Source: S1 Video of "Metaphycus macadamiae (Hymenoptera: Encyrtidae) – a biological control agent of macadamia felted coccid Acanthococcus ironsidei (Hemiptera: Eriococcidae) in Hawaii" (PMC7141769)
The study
The authors name and describe a wasp less than 1 mm long, collected in New South Wales, Australia, from macadamia leaves infested with the macadamia felted coccid, Acanthococcus ironsidei, a sap-feeding scale insect. A wasp colony was kept on infested macadamia seedlings in an insect containment facility in Honolulu, Hawaii. Adult female coccids are immobile, resemble mealybugs and enclose their bodies in felted sacs.

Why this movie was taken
The paper gives no caption and does not mention the video in its text, so the purpose is inferred. It appears to be a colour close-up of live insects in a single view, with no fluorescent marker and no label. The wasp is described as white to pale orange with clear wings. The individuals' identity, sex and stage, the filming place, scale, frame interval and duration are not stated. Focus and framing may change.
Question the movie was meant to answer (inferred): how do the wasp and the coccid behave when they are near each other?

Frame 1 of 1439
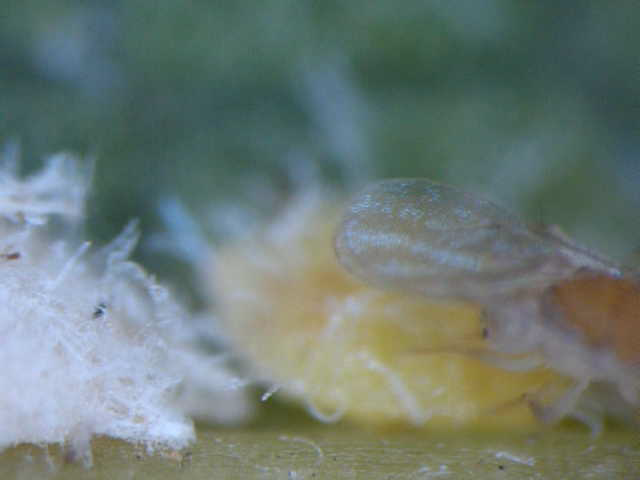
The system is a parasitoid and its probable host on a plant surface. The macadamia felted coccid feeds on sap through piercing mouthparts, and its epidermal glands spin wax filaments that the adult female mats into a felted sac. Here a dense white mass of filaments, probably such a sac, sits beside a plump yellow coccid that carries only scattered curled filaments. The exposed one is probably a nymph or a young female that has not yet enclosed herself, although its stage cannot be confirmed.

The small wasp has an orange thorax and clear wings folded flat over its abdomen, fitting *Metaphycus*. If it is *M. macadamiae*, its pale colour points to a female, because males are dark; a female lays a single egg in a young adult coccid, and also pierces immature ones to drink their fluid (PMC10607058). The movie can show whether the wasp inspects, attacks or ignores the coccid, and whether the sessile coccid reacts.

At this moment the wasp stands against or just in front of the yellow coccid, its abdomen toward the coccid and its head out of view. In the encyrtid *Microterys flavus*, a drilling female instead raises her thorax and brings her abdomen forward beneath it (PMC12376389), so this posture would equally suit resting or walking past. The thin projections beneath the abdomen could be legs, so I cannot claim an inserted ovipositor.

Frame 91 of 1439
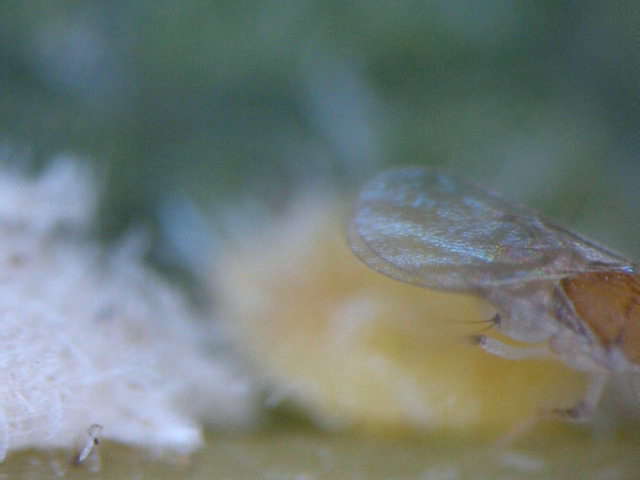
The wasp mostly holds its ground beside the coccid while its near middle leg changes from a raised to a supporting role. At first the leg is bent, its lower part folded back toward the rear; it flexes and stretches briefly around frames 19-22, folds again, and by 31 has extended down and back to brace against the plant. The body shifts slightly with it. After that the wings stay folded and the stance barely changes, so the wasp is neither fleeing nor walking through.

The dark spot on the flank of the abdomen now resolves into a small plate bearing long bristles. In encyrtids this is the cercal plate, a touch-sensitive organ set forward of the abdomen's tip, so these bristles are not an ovipositor. The pale, dark-tipped rod beneath them is probably a hind leg bent at the knee, resembling the lower leg, though an ovipositor or its sheath cannot be excluded.

As focus moves onto the wasp, the coccid blurs, which places much of the wasp's body nearer the viewer and weakens the case for drilling into this coccid. The coccid shows no visible response, as expected of a settled sap-feeder.

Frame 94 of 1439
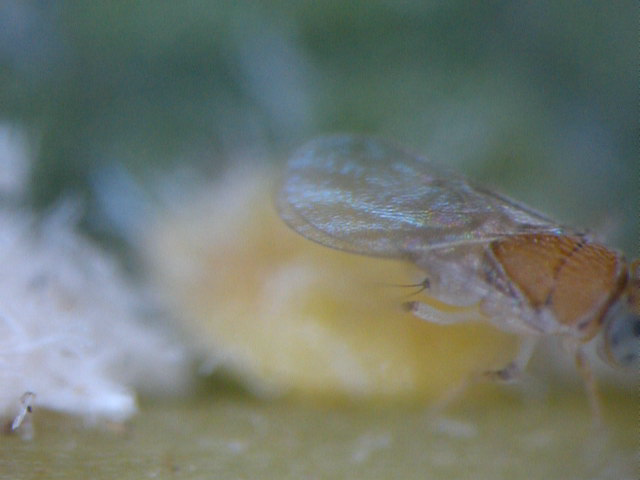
The wasp is still standing in front of the coccid, and neither insect visibly moves. Wasp, coccid and wax mass keep the same spacing as the view shifts. The wings stay folded, and the pale rod beneath the abdomen keeps its pose, so nothing suggests probing or withdrawal.

The shift brings part of the wasp's head and a large, pale grey compound eye into view, and shows what is probably a foreleg reaching down to the plant. The head points away from the coccid, so at this moment the wasp is not examining that insect with its antennae, which remain out of view. In the encyrtid *Microterys flavus*, the female skims the host with both antennae, then stretches her forelegs, raises her thorax and brings her abdomen forward beneath it to drill (PMC12376389). This level stance beside the coccid, with no visible contact by the abdomen tip, does not match that sequence, so resting or watching is more likely than attack.

More of the orange thorax also shows, divided by a seam between hardened plates. In encyrtids, the thorax houses the muscles for flight and jumping.

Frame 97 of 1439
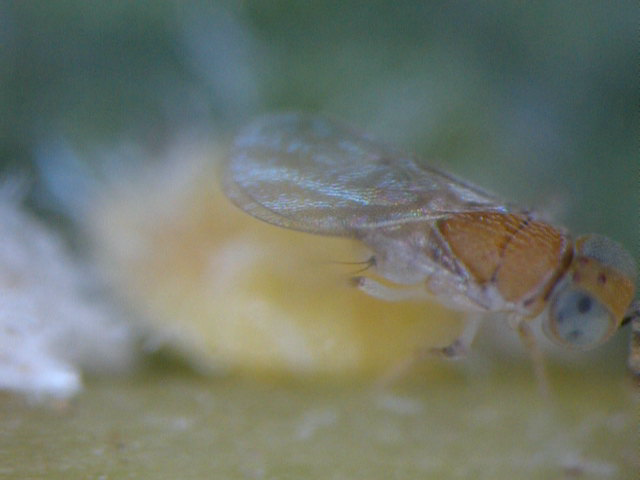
The wasp still holds its stance, and its spacing from the coccid and wax mass is unchanged as the view shifts, so this interval shows no approach, probing or retreat. The coccid shows no reaction.

The head is now almost wholly in view and carries the organs a wasp uses to survey its surroundings. The dark spots in the pale compound eye are probably pseudopupils, where the ommatidia pointing at the camera absorb the light instead of scattering it back. The small reddish dots on the crown are probably ocelli, simple eyes that in other insects sense overall brightness and help stabilise flight.

The dark, jointed piece in front of the face is probably the base of an antenna. It lies ahead of the head, away from this coccid, which supports the earlier reading that the wasp is not examining it. The antennal tip is hidden, so the wasp could be tapping the plant or something else ahead.

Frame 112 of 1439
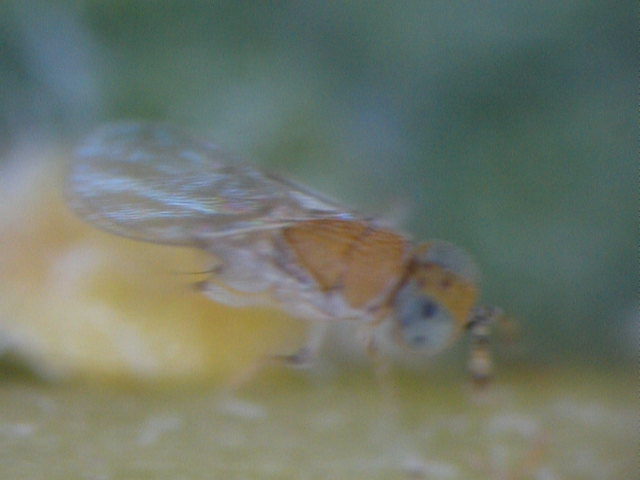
The wasp keeps standing in front of the coccid, now with at least one antenna visible and hanging from the face toward the plant. Dark and pale bands mark its segments, a pattern used to tell *Metaphycus* species apart. In parasitoid wasps the antennae carry odour pores and, near the tip, touch and taste hairs, so a female reads a host by tapping it.

Here the antenna keeps the same angle to the head throughout, which argues against the tapping I left open earlier, although very quick taps could be missed. The tip ends close to the plant surface, but contact cannot be resolved, and no second insect is visible at it. A fainter piece beside it is probably the other antenna.

The legs and folded wings hold their pose and the gap to the coccid does not change, so resting, or passively sampling odour, now seems likelier than host inspection. The coccid shows no reaction.

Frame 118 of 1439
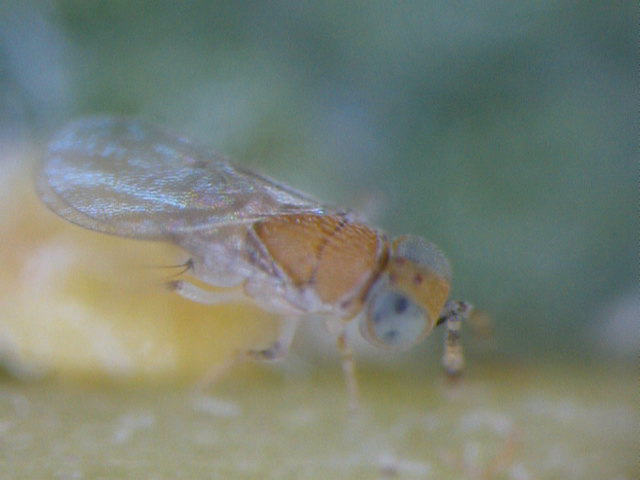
The wasp goes on standing still, bearing its weight on its legs without stepping toward the coccid. Its antenna keeps its angle to the head, and the dark pseudopupils stay at the same places in the compound eye. Because pseudopupils shift when an eye turns relative to the viewer, this is good evidence that the head did not turn to scan. The coccid shows no response, so resting remains the likelier reading.

Sharper focus resolves the foreleg reaching down to the plant and another leg bent at a dark-marked joint, probably the knee of a middle leg. The rod beneath the abdomen has a similar pale shaft and dark end, which strengthens its reading as a hind leg rather than an ovipositor.

The folded forewing now shows fine texture, probably rows of tiny hairs, and an iridescent sheen. In other small wasps, such sheen comes from light interfering within the very thin cuticle of the wing membrane.

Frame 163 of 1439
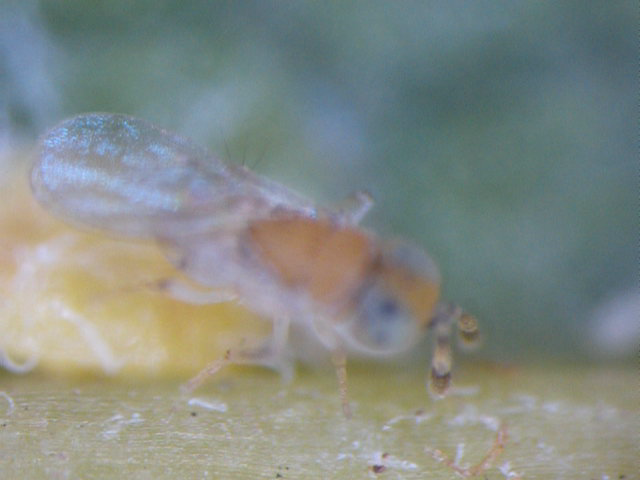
The wasp still holds the same stance, with no step, turn or backward shift toward the coccid. The leg positions, pseudopupils and folded wings keep their arrangement, so the interval again favours resting over attack.

Focus has moved deeper, bringing out the coccid's curled wax filaments as the wasp's near side softens. This supports the earlier reading that the coccid lies behind much of the wasp. The coccid's visible flank shows no response.

Both antennae now show their banded segments clearly. One hangs toward the plant while the other is seen more nearly end-on, and neither sweeps or drums. The lower tip is very near the plant surface, so a light, still contact remains possible.

The bristles now visible above the abdomen probably belong to the cercal plate on the wasp's far side, matching the near-side set. Such a pair could sense touch or air movement on both flanks, but nothing here shows a response to either.

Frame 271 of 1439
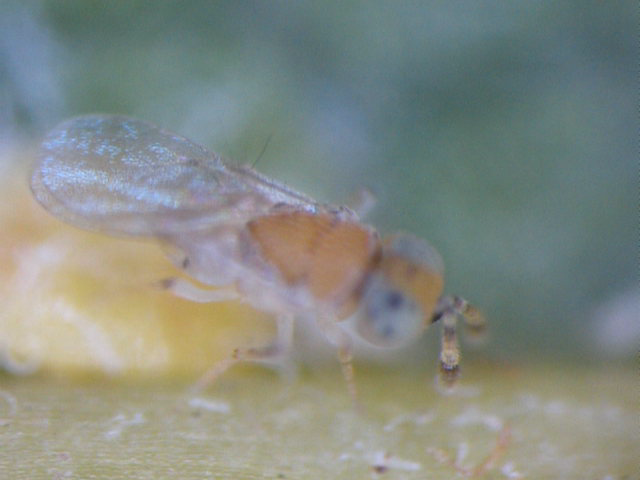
The wasp breaks its stillness to groom with its near foreleg. After a brief lift at frame 193, the leg swings forward from 202 and its tip reaches the mouth region by 208. It drops at 211-214, then returns to the face at 217. From 220 to 229 the foot stays near the mouth while the upper leg is drawn back beneath the neck and the head rises by about a quarter of the eye's height, as if the leg were being pulled through the mouthparts. By 235 the leg is down again, set slightly further forward, and the head sinks back.

This repeated reach and draw fits cleaning of the leg or mouthparts better than a shift of balance. Both antennae briefly hang lower, side by side, around 217, but no contact between foreleg and antenna is visible, so antennal cleaning is not shown. In carpenter ants, a notch and spur on the foreleg clean the antennae, and ants deprived of them lose their odour responses (PMC8471180); a clean foreleg would serve a host-seeking wasp in the same way. Tasting something picked up from the plant is also possible.

The wasp neither turns toward nor probes the coccid, which shows no response. The sharper thorax now shows rows of fine bristles, which are probably touch-sensitive.

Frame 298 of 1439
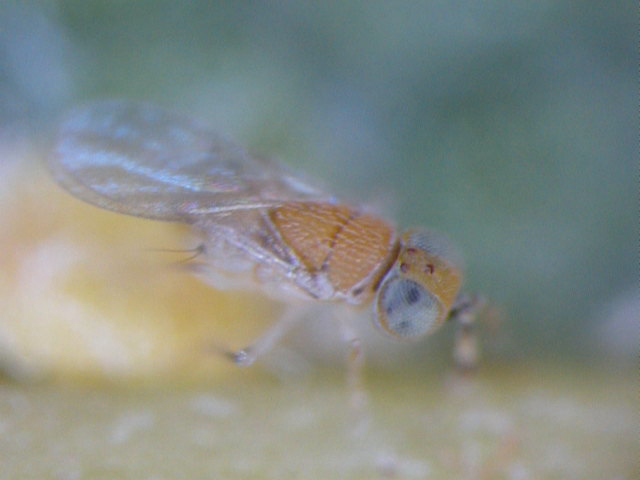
The wasp rocks once and then holds its near middle leg in a new, flexed pose. At frame 274 the head and thorax jerk up and forward, the middle leg swings back and the near foreleg is reset. By 280 the middle leg has folded, its dark knee projecting to the rear and held clear of the plant, much as at the start of the movie. The body tilts slightly to show more of its upper surface, and from then on the stance barely changes. The wasp is probably redistributing its weight, although an abandoned step or a bout of leg cleaning is also possible.

It does not turn toward the coccid, and the antennae still hang ahead of the face without visible drumming. The rod beneath the abdomen keeps its pose and again looks like the middle leg's knee, so it is very probably the hind leg.

As focus moves nearer, a triangle of reddish spots on the crown strengthens their identification as three ocelli, and the compound eye shows its fine facets. The softened coccid gives no visible response.

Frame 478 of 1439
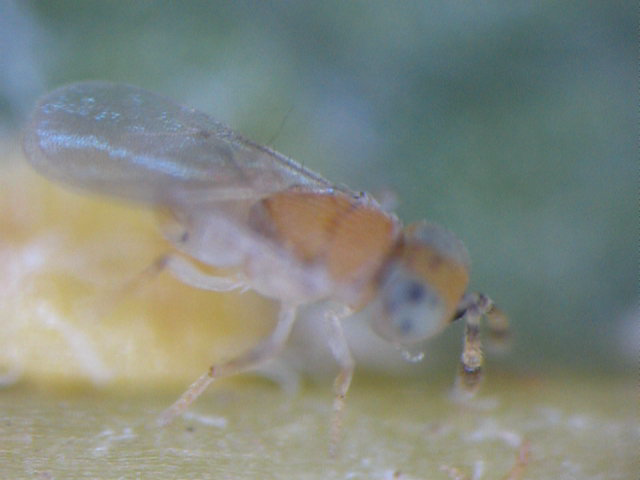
The wasp returns its near middle leg to the plant and then wipes its foreleg at its mouth. The middle leg stays folded at first, kicks out briefly at frame 355, folds again, and is planted from about 364 on, bracing the body for what follows. In encyrtids, enlarged middle legs drive jumping, but no take-off follows.

By 388-394 a curled white thread is visible at the end of the near foreleg and moves with it. The leg then swings to the face, and at 397-403 its foot and the thread are together at the mouth. By 406 the leg is being drawn back beneath the neck, and by 409 it is down again, leaving the thread hanging under the face. The thread is therefore most likely a coccid wax filament carried on the foot and left at the mouthparts, rather than a palp. This repeats the earlier reach and draw, so grooming is now the best reading; brief foreleg shifts near 430 and 454-457 do not reach the face.

The rod beneath the abdomen now shows a dark joint with a fainter segment beyond it, which all but settles it as a hind leg. No ovipositor appears, the antennae still hang forward, and the coccid shows no response.

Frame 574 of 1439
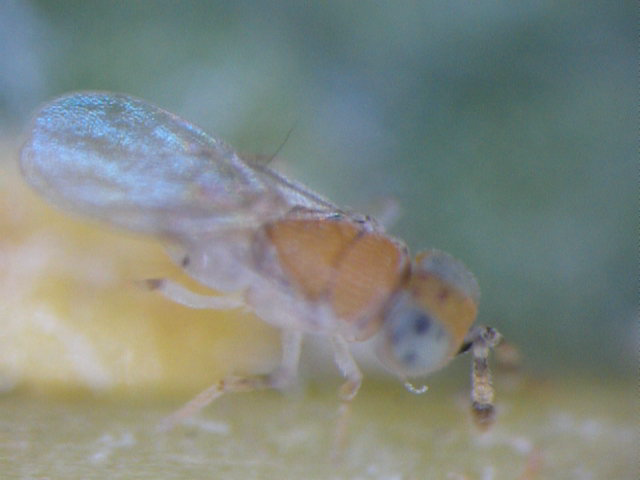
The wasp slowly lowers its body toward the plant without taking a step. Its planted middle leg and foreleg keep nearly the same footholds but bend more, while the head and thorax sink closer to the surface. The head begins to dip first, and the rear follows late in the interval. Leg muscles are probably letting the joints flex into a lower stance, which would fit settling to rest. A low crouch can also precede a jump in encyrtids, but no take-off follows here.

The antennae descend with the head and do not drum. The curled thread beneath the face also moves down with it, so it is still stuck to the head, in keeping with a wax filament left at the mouthparts by the foreleg. The foreleg stays on the plant throughout, so the wasp makes no attempt to remove it yet.

The hind leg and the bristled cercal plate ride along with the body, and no ovipositor appears. The coccid shows no response.

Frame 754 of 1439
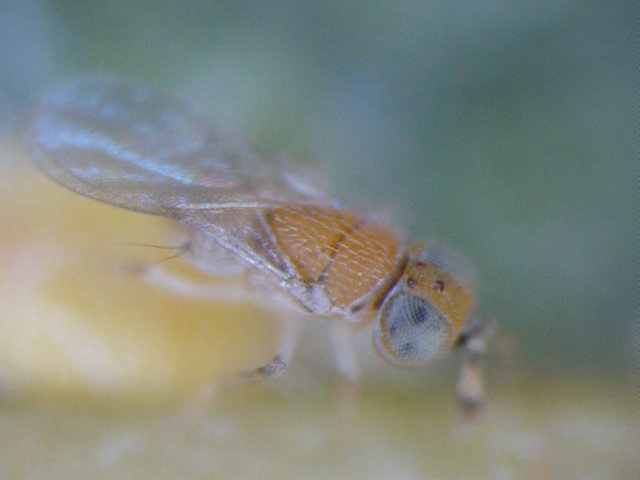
The wasp interrupts its crouch with another bout of grooming at the face, then rests again. The body rises from about frame 589 as the near foreleg leaves the plant. At 601 the leg sweeps forward beside the curled thread, and by 604 the foot is beneath the face and the thread is gone. At 607-610 the leg is drawn back beneath the neck with its foot still at the mouth, swings forward once more at 613, and is down by 619. The middle leg keeps nearly the same foothold throughout, so the wasp is not walking.

The thread vanishes as the foot passes and does not reappear when the antenna sharpens later, so the leg most likely wiped it off. This is the same reach and draw seen twice before. At 613 the near antenna also dips sharply from its base, then is held low before returning to its earlier pose by about 640. Antennal cleaning may be part of the bout, but no contact between leg and antenna is visible.

Afterward the pose barely changes. The cercal bristles trail freely behind the abdomen, no ovipositor appears, and the coccid shows no response.

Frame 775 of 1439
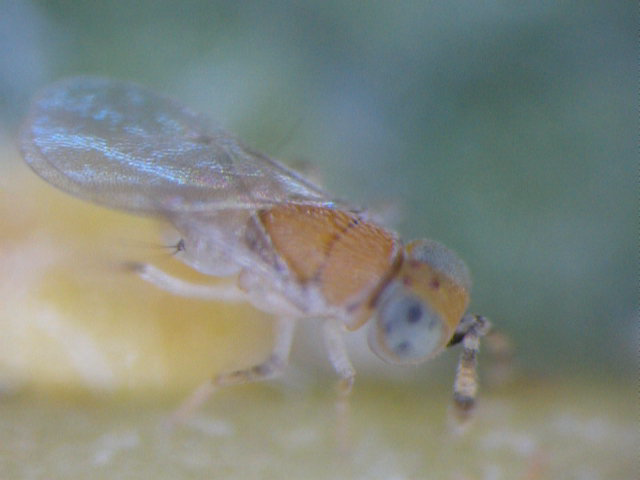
The wasp keeps resting in its low stance, with no step, turn or probing. The pseudopupils stay at the same places in the compound eye, so the head has not turned, and the antenna keeps its angle without drumming. The visible part of the coccid shows no response.

As focus moves deeper, the limbs show how the wasp supports itself. The middle leg bends at a dark-marked knee and slopes back to the plant, while the foreleg reaches down ahead of it, a braced stance rather than a stride. The hind leg's pale shaft stays raised, and the abdomen's lower outline is now clearer, with no ovipositor projecting from it.

The sharper antenna shows a faint pale end beyond its last dark band, but contact with the plant is still unresolved. The curled thread remains absent beneath the face even in this focus, which supports its removal by the foreleg. The forewing's finer texture strengthens its reading as rows of minute hairs.

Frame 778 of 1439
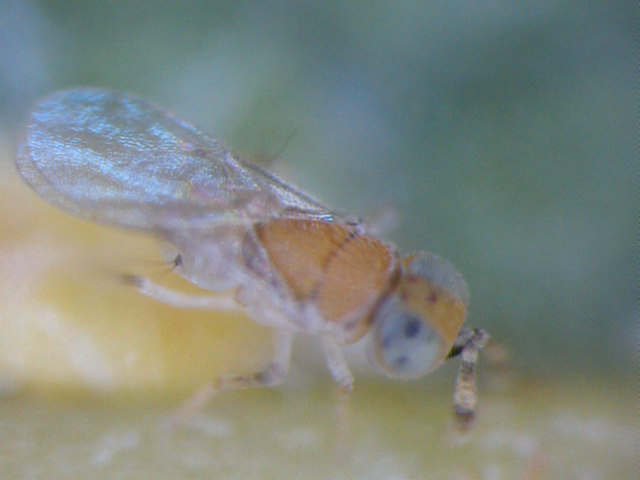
The wasp abruptly drops into a lower crouch without stepping. Head, thorax, abdomen and hind leg sink together while the coccid and plant stay put, so the insect moved and not the view. The foreleg and middle leg keep nearly the same footholds, and the visible stretch above their lower joints shortens, so leg flexion probably lowered the body. Unlike the earlier slow sinking, this drop is complete by frame 777, but repeated or missing frames make its true speed uncertain.

Such a dip could be a weight shift, a startle response or preparation for a jump, but no take-off is seen. The pseudopupils keep their places within the eye, so the head descended without turning. The antenna goes down with it, bringing its dark tip closer to the plant, although contact remains unresolved. The changed wing sheen probably reflects a slight tilt of the still-folded wings. The abdomen does not reach for the coccid, no ovipositor appears, and the coccid shows no response.

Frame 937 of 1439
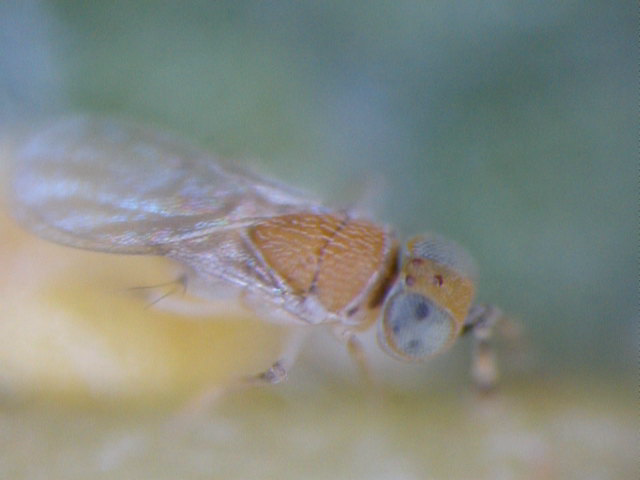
The wasp does not jump from its crouch but first settles and then grooms again. Until about frame 857 the abdomen and folded wings sink while the head stays nearly level, probably because the hind part of the body is being lowered. The pose then holds until about 913.

From 916 the near foreleg leaves the plant. It reaches forward at 919, its foot lies beneath the face by 922-925, and at 928-934 the leg is drawn back under the neck with the foot still at the mouth. The head rises meanwhile and the neck gap widens, and by 937 the leg is swinging down again. This is the same reach and draw as before, so it is probably another bout of cleaning the leg or mouthparts. No thread is visible this time, and no contact with an antenna is seen.

The thorax turns to show more of its upper surface, but the middle leg keeps its foothold, so the wasp is not walking. The abdomen does not visibly reach the coccid, no ovipositor appears, and the antennae remain ahead of the face. Rest broken by grooming therefore stays likelier than host attack, and the coccid shows no response.

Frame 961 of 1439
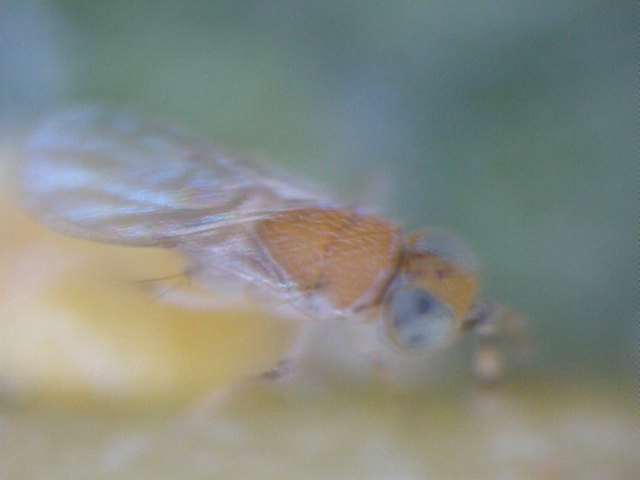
The wasp finishes setting its near foreleg back on the plant and settles into rest. The leg is still reaching down at frame 940, and by 943 it stands upright beneath the head, where it stays through 955 apart from small changes in sharpness. At 958 its tan segment slants forward briefly, which could be a small shift of footing; by 961 blur leaves only a faint spot, so its loss there need not mean movement. No further reach to the face is visible, which suggests the grooming bout has ended.

At 961 the thorax and wings lie slightly further forward and higher, but the view itself shifts by a similar amount, so any real weight shift over the planted middle leg is very small.

The pseudopupils keep their places in the eye and the antennae still hang ahead without clear drumming. No ovipositor appears, and the coccid shows no response. Rest after grooming fits best.

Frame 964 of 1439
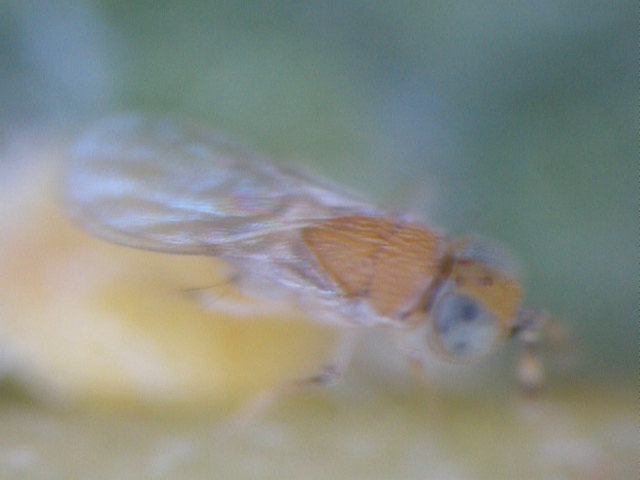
The wasp pauses in the pose it had just reached, and no step or jump follows. Wasp, coccid and plant move across the view almost together, so most of the displacement comes from the camera. The body may also sit very slightly lower over the plant, but this is too small to separate from the moving view. The middle leg keeps its bend and foothold, and the neck gap stays narrow.

The pseudopupils hold their places in the compound eye and the antenna keeps its angle to the head, so the wasp is neither turning to scan nor drumming. The foreleg is only a faint tan trace beneath the face, but everything at its depth is soft, so there is no sign that it has left the plant. No ovipositor appears, and the coccid shows no response. Rest broken by brief grooming and adjustments still fits best.

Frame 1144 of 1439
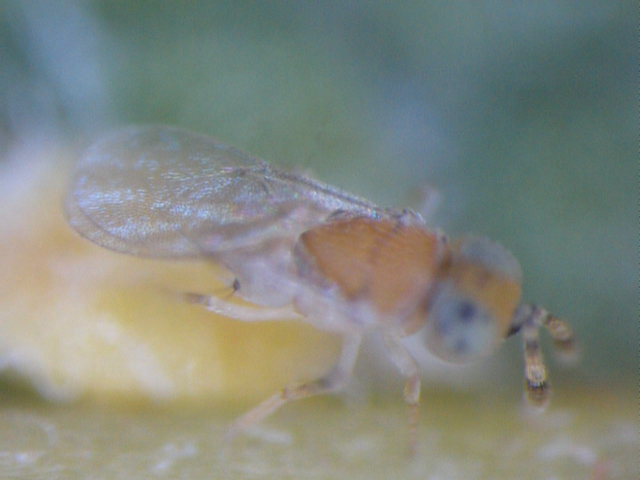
The wasp stays on its footholds but bobs its body up and down twice. It holds still until about frame 1030, then rises quickly by 1036, by almost a third of the eye's height, and sinks back part of the way by 1060. A second rise follows by 1066, after which it settles slowly and is back near its starting height by 1108. Head and thorax move together while the plant stays put, so the legs are lifting and lowering the whole body. Leg extensors and flexors are probably resetting or stretching the joints; breathing or feeding movements would not be expected to lift the thorax this far.

The near foreleg and bent middle leg stay planted throughout. The foreleg fades when focus comes nearest, around 1084, then reappears in the same place, so it has not joined another grooming bout. The pseudopupils stay put in the eye, so the head does not scan.

The hind leg shows a pale shaft with a dark end, held clear of the plant, and no ovipositor appears. Both banded antennae hang ahead without visible drumming, and the coccid shows no response. The wasp could be sampling odour passively, but active host inspection looks unlikely here.

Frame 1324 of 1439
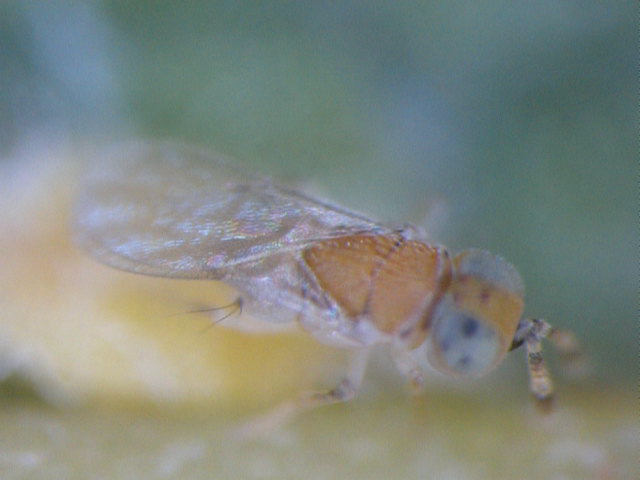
The wasp does a larger and slower push-up on its planted legs. Its body rises in uneven steps, lifting by about frame 1189, sagging around 1204 and peaking near 1234 at roughly two-fifths of the eye's height above its start, as the near middle leg straightens. It drops by 1264, then sinks further to finish lower than it began. The coccid and plant stay put and the middle leg keeps nearly the same foothold, so the legs lifted and lowered the body without a step.

Head, abdomen and antennae travel together, and the pseudopupils hold their places in the eye, so the head neither scans nor visibly probes. The foreleg stays on the plant, so this is not grooming. As with the earlier bobs, leg extensors and flexors probably reset the stance or stretch the joints. Preparation for a jump is possible, but no take-off follows.

The hind leg's dark end fades as focus leaves the legs, so its loss need not mean movement. The sharper bristles behind the abdomen still arise from the cercal plate. No ovipositor appears, and the coccid shows no response, so rest with postural adjustments remains the best reading.

